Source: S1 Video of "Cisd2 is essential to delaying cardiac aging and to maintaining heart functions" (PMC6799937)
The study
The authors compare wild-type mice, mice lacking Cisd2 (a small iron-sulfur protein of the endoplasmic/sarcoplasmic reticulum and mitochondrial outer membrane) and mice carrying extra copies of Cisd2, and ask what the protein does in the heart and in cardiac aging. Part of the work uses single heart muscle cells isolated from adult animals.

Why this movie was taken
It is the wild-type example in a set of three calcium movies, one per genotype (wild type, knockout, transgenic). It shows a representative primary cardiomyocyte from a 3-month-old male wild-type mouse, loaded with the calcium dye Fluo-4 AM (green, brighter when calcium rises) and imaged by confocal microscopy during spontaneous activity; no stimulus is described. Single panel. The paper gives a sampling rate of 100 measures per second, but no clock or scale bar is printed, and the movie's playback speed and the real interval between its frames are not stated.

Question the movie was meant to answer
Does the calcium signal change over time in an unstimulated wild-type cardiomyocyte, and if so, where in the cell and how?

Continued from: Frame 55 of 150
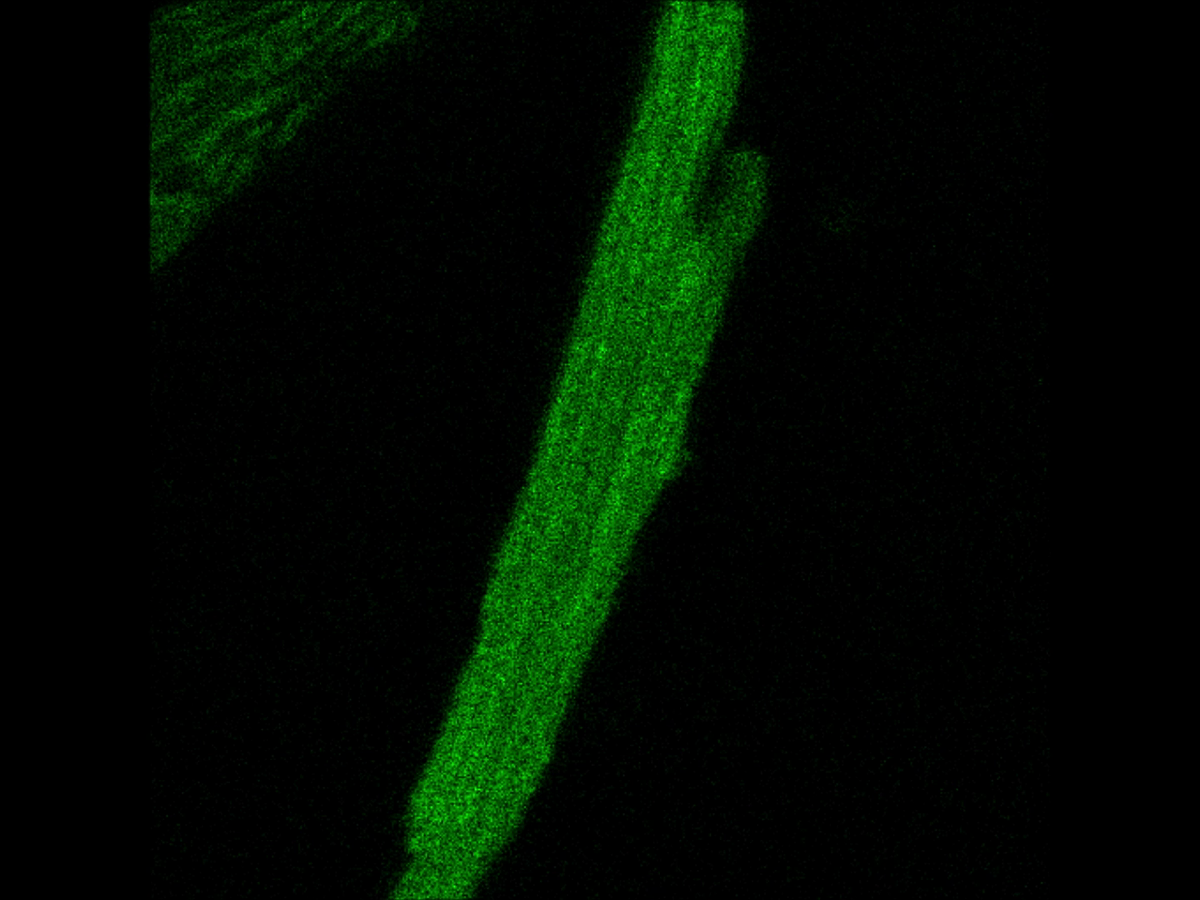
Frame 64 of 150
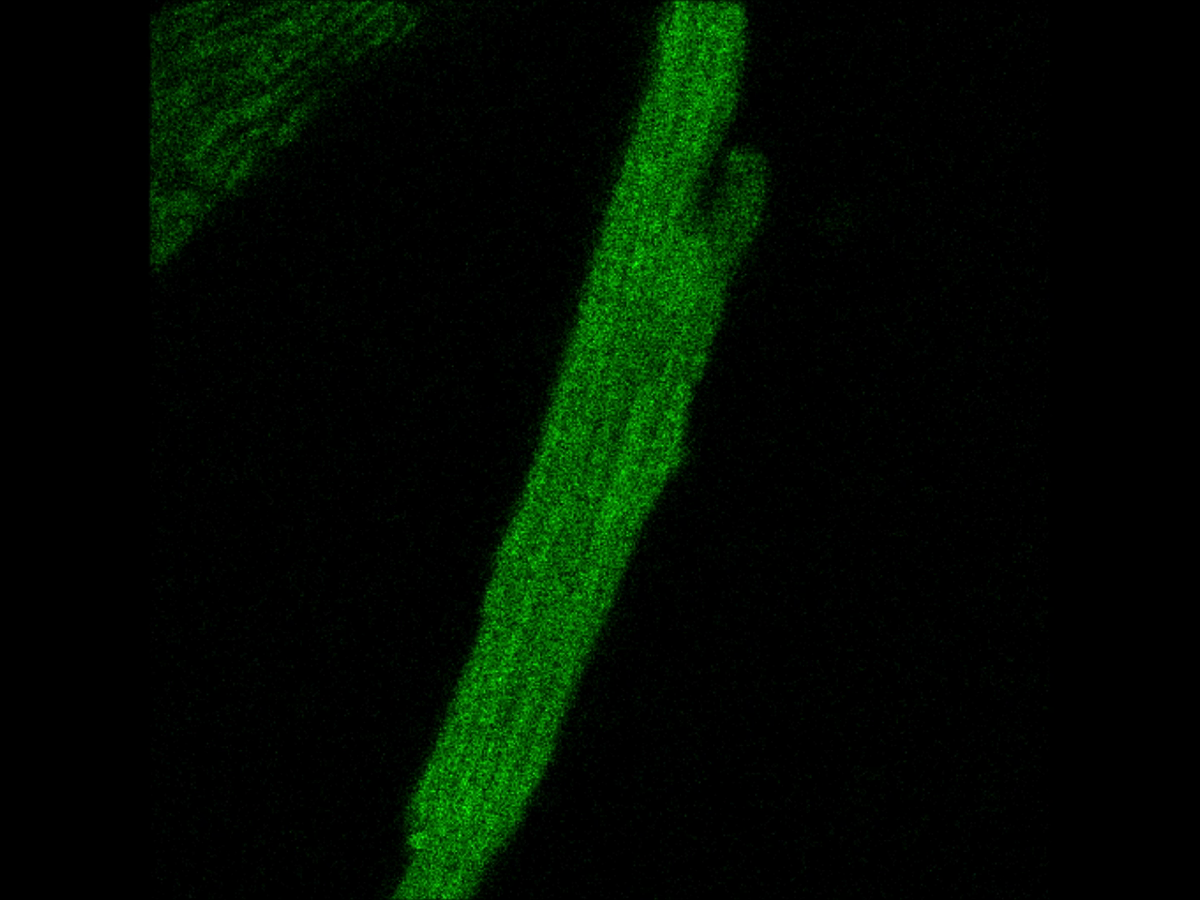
The cell spends this interval in small local releases that do not grow into a wave. By frame 58 the strongest lies in the shaft beyond the side branch, where Fluo-4 rises to about 1.4 times its resting level; the shaft at the branch base brightens more modestly, and a fainter area appears toward the unbranched half. By frame 61 the patch beyond the branch is gone and a distinct one appears at a new site, along the branch-side edge between the branch and mid-shaft. Frame 63 shows the same image, and by frame 64 the patch has faded, with no front moving away.

These patches span about a third of the cell's width, more than a typical spark, so probably clusters of neighbouring release sites opened together. The calcium reaching the next sites was probably too little to open their ryanodine receptors, perhaps because the reticulum was still refilling after the large release, while SERCA and diffusion removed it.

Activity keeps returning near the branch base and in the shaft beyond the branch, hinting at locally more excitable sites, though slow clearance could contribute. The neighbour stays dim.

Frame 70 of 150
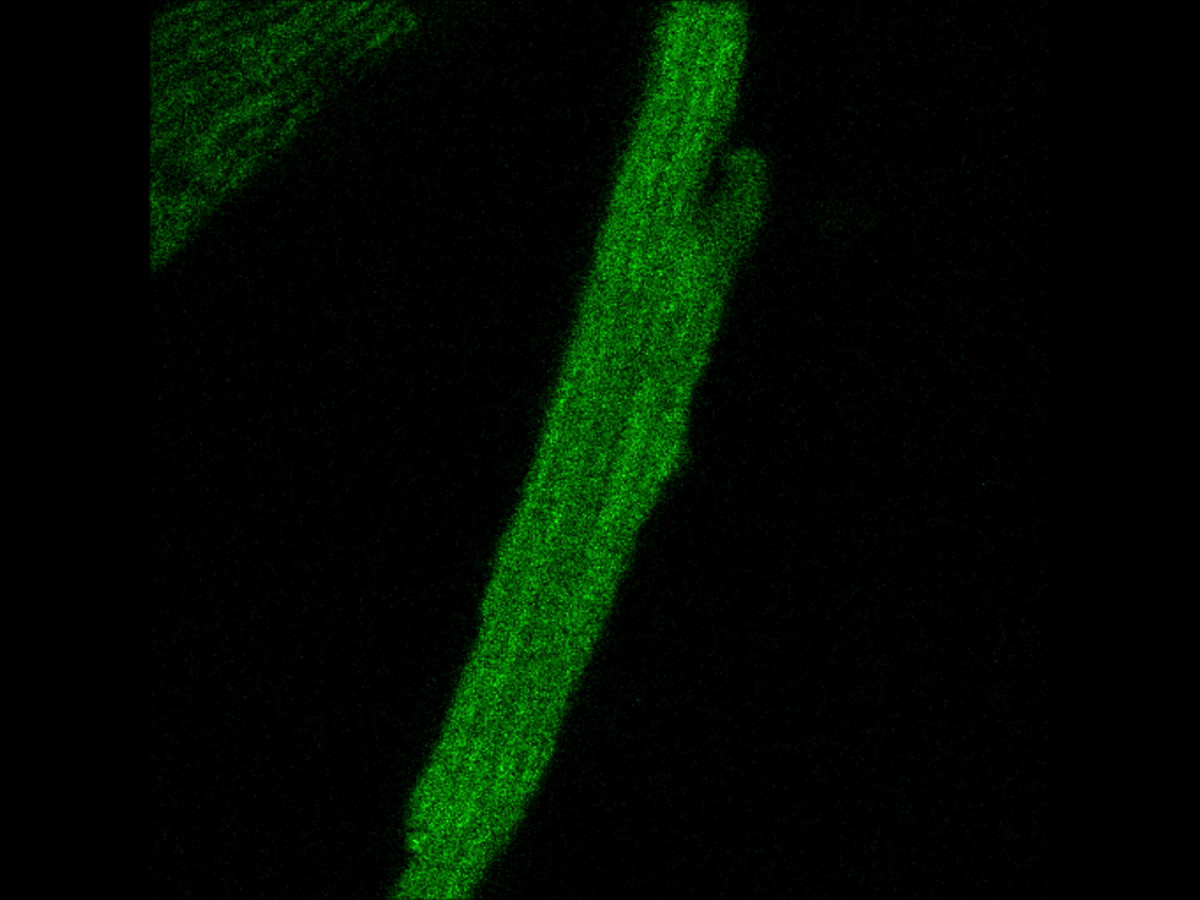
The cell has ended its run of small local releases with another large calcium rise, probably a wave running away from the branched end. At frame 67 Fluo-4 forms a smooth slope along the cell, only modestly raised in the middle and clearly highest toward the unbranched end, with no sharp front left. This mirrors the gradient at frame 25, so the brightest end was probably the last to release and calcium behind it was already being cleared. The onset was not captured, so a near-synchronous release followed by slower clearance at that end remains possible.

A purely local release is less likely, because mobile buffers and SERCA would keep calcium from diffusing so far along the shaft.

By frame 70 calcium is near its starting level, at most slightly raised at the unbranched end. The cell can evidently release and clear calcium repeatedly, which implies that the reticulum refills between events. The neighbour shows no matching rise.

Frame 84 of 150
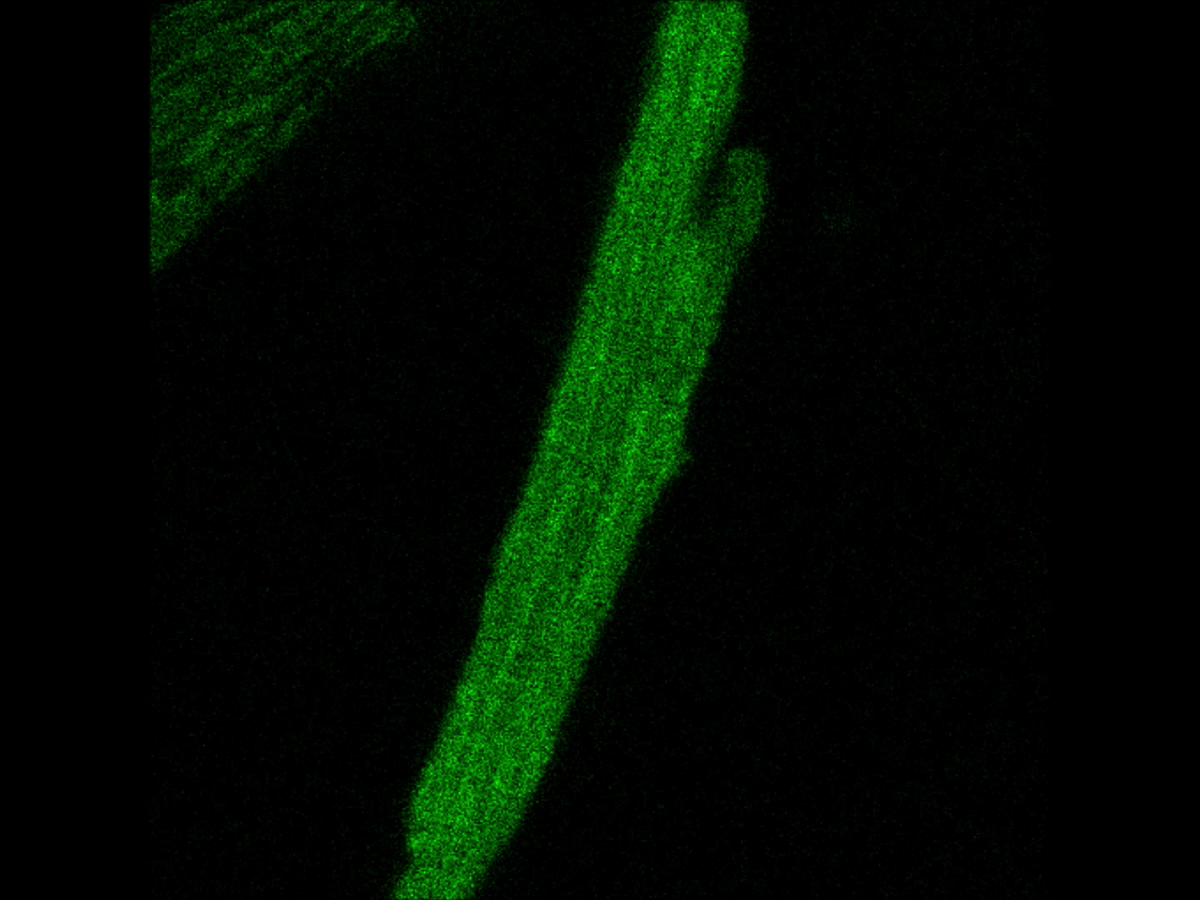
The cell rests after the last large release, then makes another local calcium release at the base of the side branch. Fluo-4 stays low and even from frame 70 through frame 77, so the reticulum is probably refilling. At frame 79 a bright patch covers much of the shaft's width there, strongest toward the edge opposite the branch and grading off toward mid-shaft. It is too broad for a single spark, so a cluster of ryanodine receptor sites probably opened together.

By frame 82 the patch is gone and the rest of the cell is at its starting level, which fits a release that failed to spread before SERCA and diffusion removed it. However, this cell can clear a large release within a few frames, so a brief wave in the gap cannot be excluded.

Because this region was quiet beforehand, slow clearance cannot explain its brightening. That strengthens the case for locally excitable sites, though not their cause. Frame 84 shows no follow-on release.

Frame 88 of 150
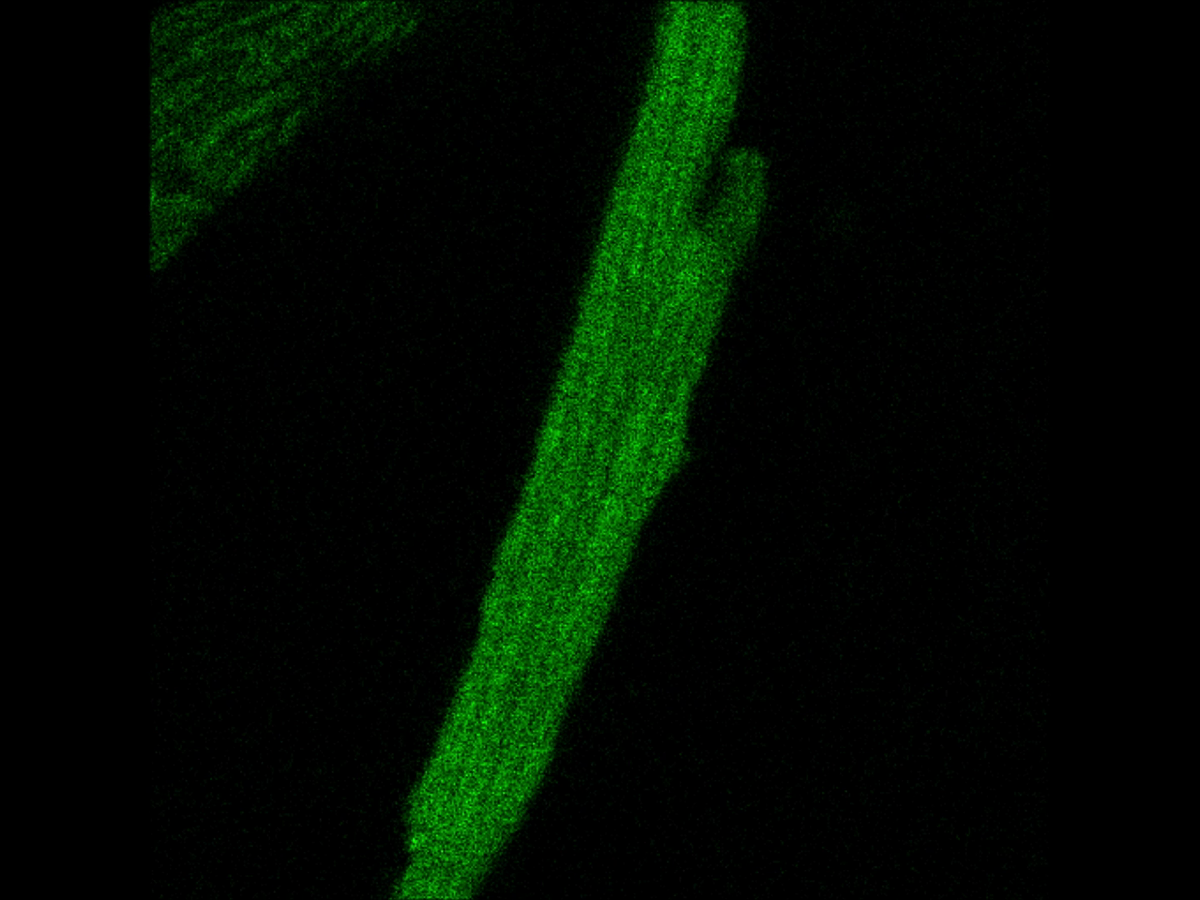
The cell fires another large release and clears it. Fluo-4 goes from rest at frame 84 to high along the whole cell at frame 85, including the side branch, with no front or unreleased stretch; calcium is highest toward the unbranched end. Frame 87 is the same image. By frame 88 calcium is near its starting level everywhere, probably through SERCA and the sodium-calcium exchanger.

This slope resembles frames 37 and 67, so it may reflect larger release or slower clearance at that end during near-synchronous, action-potential-like events. My wave reading at frame 67 is therefore less secure, although fast waves repeatedly starting near the branch would look similar.

A brighter, lengthwise-elongated patch toward the branch-side edge lies at the same place as in the rises at frames 37 and 52, and is unremarkable at rest. That suggests a fixed structure, possibly a nucleus. In rat ventricular cells nuclear calcium rises later and falls more slowly than cytosolic calcium (PMC6373492). It is nearer the branch than the failed release of frame 61.

The branch keeps its width but its outer edge draws in slightly while calcium is high, then recovers by frame 88, and the notch near the unbranched end moves with it, probably brief contraction.

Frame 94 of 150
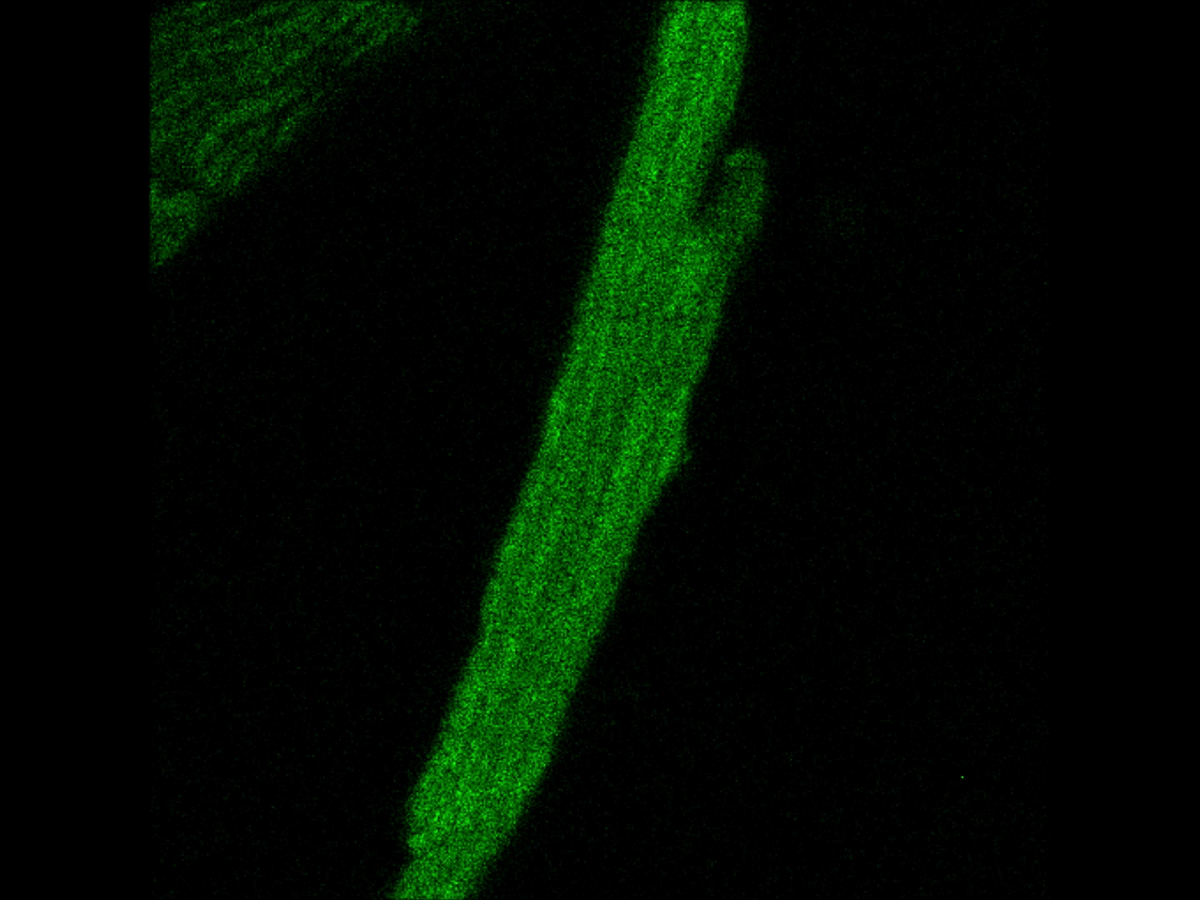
The cell is in another quiet interval, probably refilling its sarcoplasmic reticulum while its ryanodine receptors recover after the last large release. Fluo-4 stays low and fairly even along the shaft from frame 88 to frame 94, with no wavefront or broad patch. The shaft at the base of the side branch is at most slightly brighter at frame 94, too weakly to call another release at that often active site.

Frames 90 and 93 are repeats of 88 and 91, so the cell is sampled only sparsely here, and a brief release between distinct images could be missed.

While calcium is low, the side branch and the shaft's outline stay close to their resting positions. This fits the reading that the slight movement at frame 85 was contraction, although a focus shift at that moment is not ruled out. The neighbour shows no matching rise or event.

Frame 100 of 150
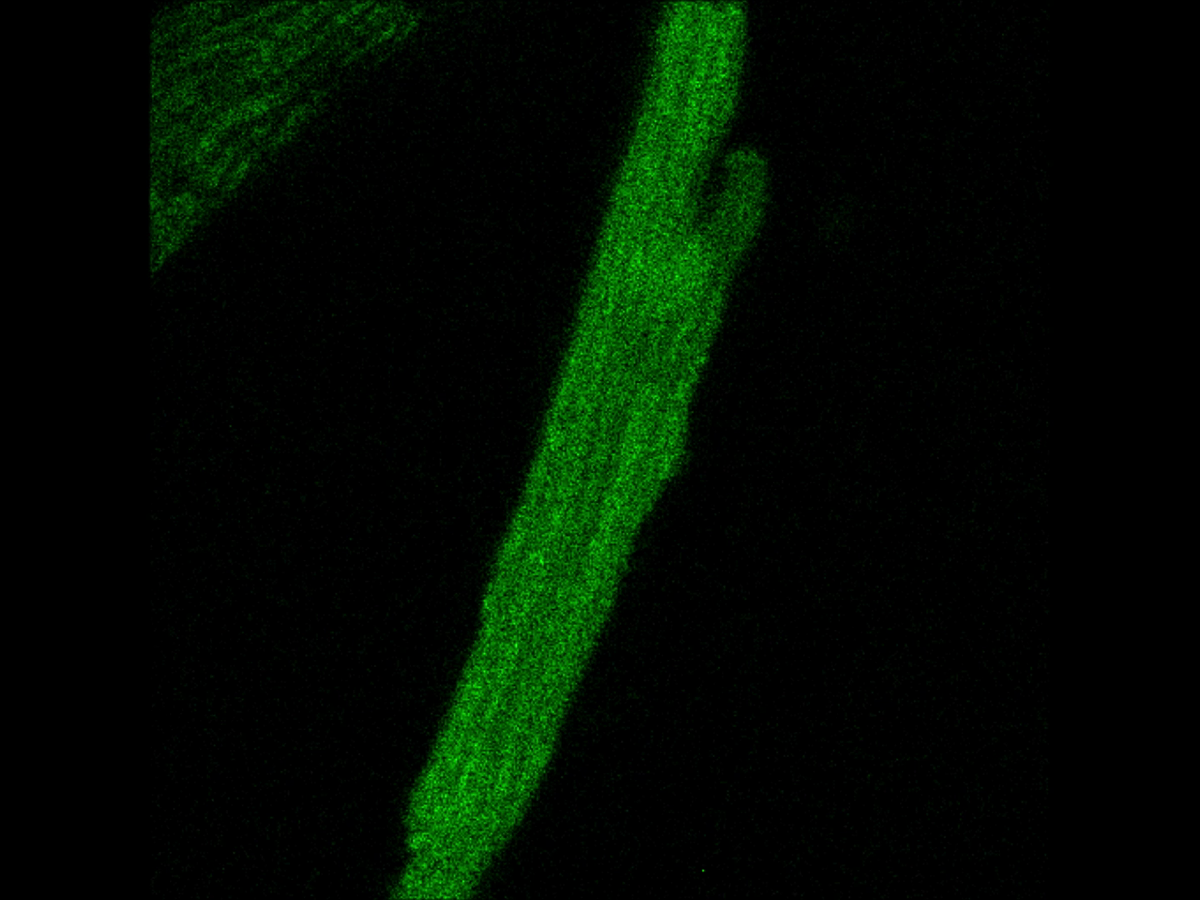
The cell fires another large calcium release and clears it before frame 100. At frame 97 Fluo-4 is raised along the whole shaft, by about a tenth beside the branch and rising smoothly to about 1.8 times resting at the unbranched end, with no front. This slope now recurs in several large events. Either calcium repeatedly runs away from the branched end and is caught late, or a near-synchronous, action-potential-like release is regularly larger or slower to clear at that end. The missing onset leaves both open.

A small patch at the branch-side edge of the shaft, near the site active at frame 61, is only slightly more raised than its surroundings, so it may mark sites that open easily or clear slowly. The elongated, nucleus-like spot nearer the branch is again raised more than the shaft beside it.

By frame 100 calcium is near its starting level, probably through SERCA and the exchanger, though the branch base stays slightly brighter. The notch on the opposite edge lies nearer the branch at frame 97 and returns by frame 100, as in frames 37 and 40, which supports brief contraction over a focus shift.

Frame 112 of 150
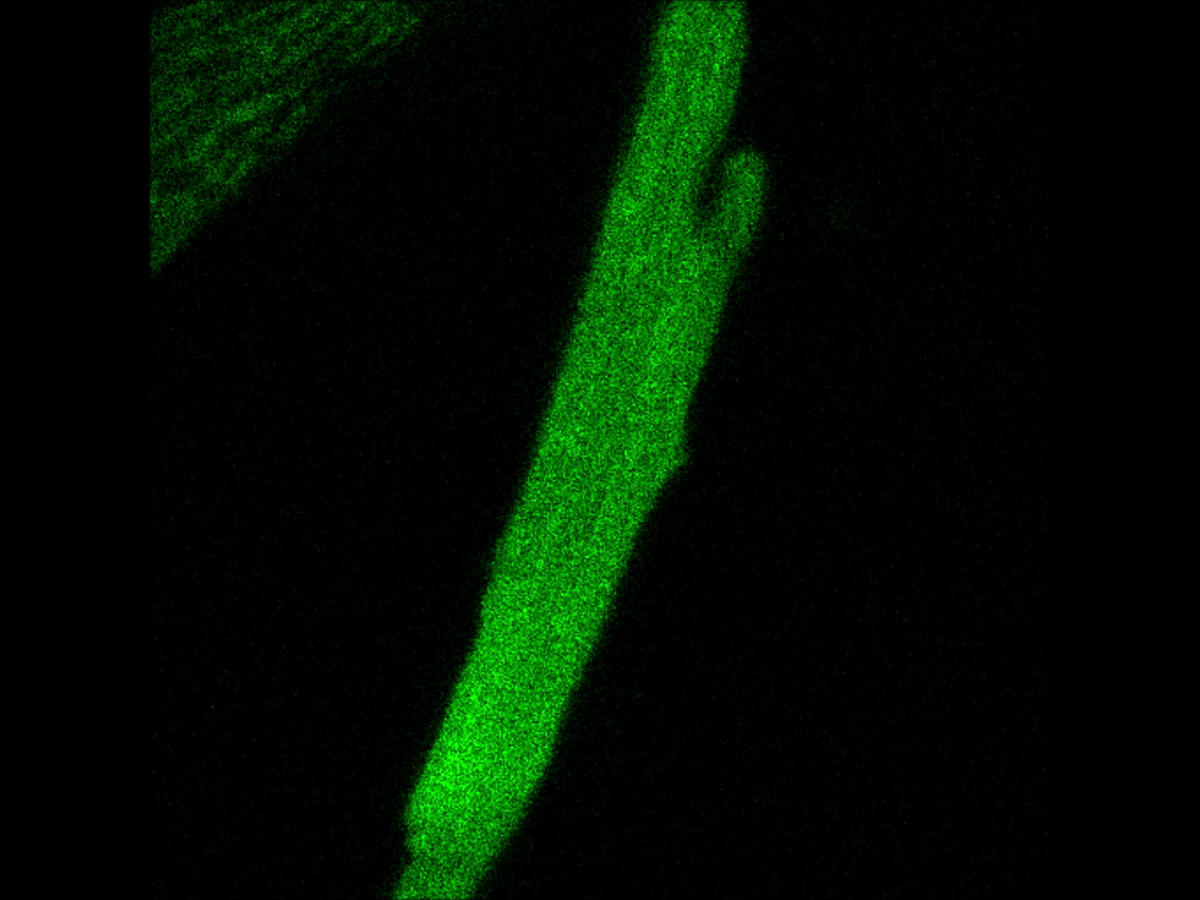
The cell is quiet through frame 104 apart from a faint patch toward the unbranched end, then releases calcium at the far end of the shaft beyond the side branch, and soon after makes a much larger rise. At frame 106 Fluo-4 is bright across the full shaft width there, about twice resting, falling off before the branch; frame 108 is the same image. By frame 110 that end is near rest, but a weaker patch lies in the shaft beside the branch. The release may have recruited sites a little farther along, or these fired separately; a wave reaching this end from outside the field is also possible. It shows that the branched end can be active on its own.

By frame 112 calcium is raised along the shaft, peaking near the unbranched end and lowest beyond the branch. Mid-shaft and the unbranched end were at rest at frame 110, so this may be a separate event, or a wave that grew from the patch beside the branch and ran away from it. The branched end's store may still be partly empty, adding to the familiar slope. The branch's outer edge again sits slightly inward while calcium is high, fitting contraction or focus movement.

